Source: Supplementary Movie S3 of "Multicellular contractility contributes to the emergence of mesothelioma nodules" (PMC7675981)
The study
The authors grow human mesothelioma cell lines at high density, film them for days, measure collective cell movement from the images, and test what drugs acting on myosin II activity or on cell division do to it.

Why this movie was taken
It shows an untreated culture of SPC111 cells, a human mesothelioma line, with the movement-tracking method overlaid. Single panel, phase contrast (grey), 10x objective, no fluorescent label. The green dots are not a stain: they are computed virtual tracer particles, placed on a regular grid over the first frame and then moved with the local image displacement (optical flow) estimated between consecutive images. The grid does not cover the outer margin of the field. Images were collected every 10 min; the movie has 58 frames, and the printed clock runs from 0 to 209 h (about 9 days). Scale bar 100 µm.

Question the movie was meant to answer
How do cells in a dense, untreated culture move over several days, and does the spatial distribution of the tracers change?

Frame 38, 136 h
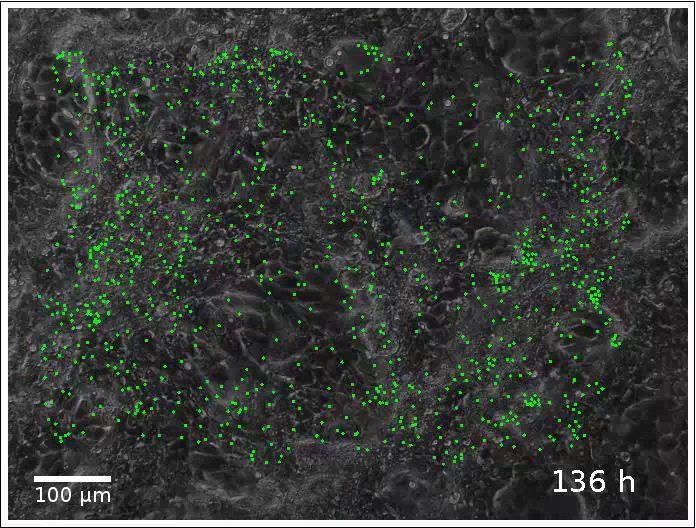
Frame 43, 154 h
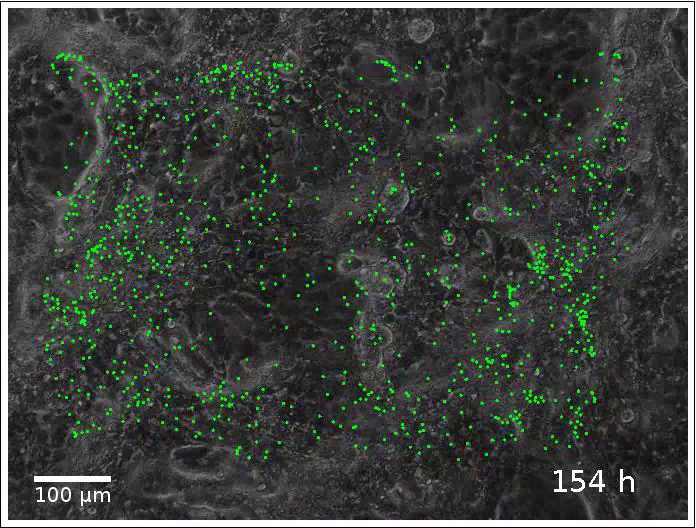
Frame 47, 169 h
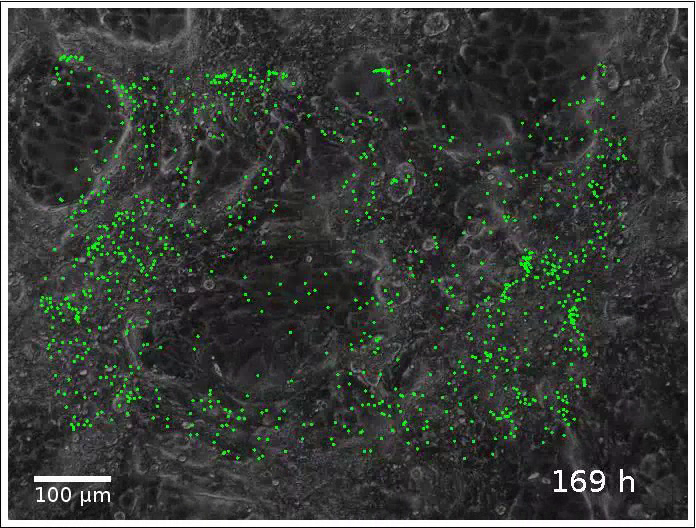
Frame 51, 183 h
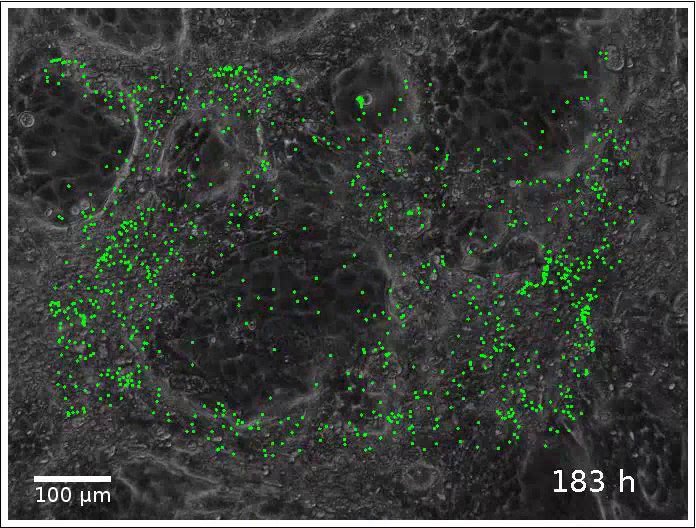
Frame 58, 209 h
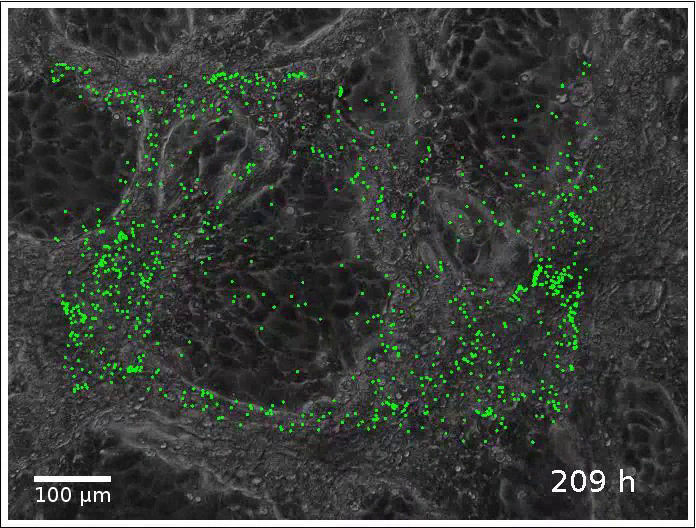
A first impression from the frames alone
The lower half of the large domain is nearly empty of tracers while the upper half keeps an open, fairly regular array. From about 154 h the remaining interior tracers lie mostly in the upper half and change position little, yet polygonal cells later fill both halves. The lower cells therefore either derive from a very small starting area, implying strong local stretching or proliferation, or they are a lower layer uncovered when the tracked upper tissue moved away with its tracers. This asymmetry could help separate spreading from layer retraction. The choice between them is inference.

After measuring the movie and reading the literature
Lower half of a cleared patch lacks tracers
In a nine-day film of mesothelioma cells, virtual tracers in the lower part of one cleared patch ended mostly at its rim while many in the upper part stayed inside; both parts widened about equally, and the film cannot tell spreading of one layer from the uncovering of a lower one.

As SPC111 cells contract, dense strands gather around flat, dark patches of polygonal cells. In the largest patch of Movie S3 the first reader saw tracers in the upper half and almost none in the lower. That is there, in this one patch: 15 against 2 dots at frame 50, 13 against 1 at frame 58, whatever the outline margin. It develops late. A fixed box holds 24 and 24 dots at frame 33, 15 and 15 at frame 40; early contrasts are not significant, and correcting for choice of axis gives p = 0.016, 0.023 and 0.063. The upper dots are not regular and most well-followed ones shift about a cell width.

Of dots followed from frame 38, 15 of 25 upper and 3 of 21 lower end inside the patch (p = 0.002). The lower ones moved no further than the upper ones (15 against 18 px); they began nearer to what became the rim.

The reader offered two origins for the lower cells. Origin from a very small area is not supported: expansion from frame 38 is 1.6 to 2.0 times below and 1.8 to 1.9 above, and basins end near their initial size. Uncovering of a lower layer is possible but unproven. For it, a bright edge with a veil-like lamella crosses the lower part at frames 41-45. Against it, downward speed rises gradually towards the rim, with no step. Plain dilution predicts about 4.6 dots where 1 is seen (p = 0.058), and the lower source region held only about 5 dots to begin with, half the density of the upper one. I therefore prefer ordinary opening and spreading from a tracer-poor start, at about even odds, over uncovering (30%) and tracer slip at the edge (15%). The deciding evidence, depth sections, labelled nuclei or the 10-min frames, is missing; my 3.7 h flow agrees only moderately with the tracers.

The pattern did not repeat in the one comparable patch: Movie S4's large domain holds 9 and 11, though tracer-poor patches do recur there.

The paper already reports tracers gathering in nodules, an epithelioid monolayer between nodules, and nodules on a basal monolayer; related hole opening and bilayer retraction are published. The half-patch asymmetry is unreported but small, single and explicable by known processes, so interest is low.

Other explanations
1. Uncovering: a contracting upper sheet peels off a lower layer and takes its dots away (about 30%). For: moving edge and lamella; bright-to-dark boundary moves from y about 365 to 400-420; 18 of 21 lower dots leave the domain or end on its rim; the paper allows nodules on a basal monolayer. Against: no velocity step; interior features drift down with the rim; lower dots moved no further than upper dots.
2. Tracer slip at the bright moving edge, the stated refuter (about 15%). For: flow is blind to layers; in frames 47-52 image flow at y 380-400 is about 3 px/frame but rim-band dots (y 375-430) average 0.9 (mixed band). Against: my coarse flow also leaves only 6 of 21 lower dots inside, against 3 of 21 real ones. Not excluded.
3. Strong stretching or proliferation from a very small area (about 5%). Against: 1.6-2.0x expansion, like the upper half; final basin size is like the initial one; the source's hydroxyurea cultures also show flat patches between nodules. Divisions were not counted.
4. Overlay fault: no sign of one in dot continuity and green area.

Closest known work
PMC7675981 (source, opened): same process at culture scale; nearest known. Left as new: only the uneven tracer loss within one domain, unexplained.
PMC10008632 (opened, passages): contractility opens holes in flat multilayer smooth-muscle sheets and rims retract into aggregates; no tracer-void argument.
PMC8514103 (opened, passages): HRAS MCF10A islands form two layers before retraction; whole confined islands.
PMC6834294 (opened, passages; a study the source cites): contractility-driven holes on Matrigel; holes are cell-free.

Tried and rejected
My first draft favoured uncovering (60%); lowered after the velocity-profile and Poisson tests. Simple dot linking lost most tracks (115 survive of 769 from frame 33); replaced by flow-guided following. Automatic scale-bar detection hit the frame border. Kymographs did not settle whether cells under the edge were stationary. Regularity of the upper array: negative. Dividing cells were not counted.

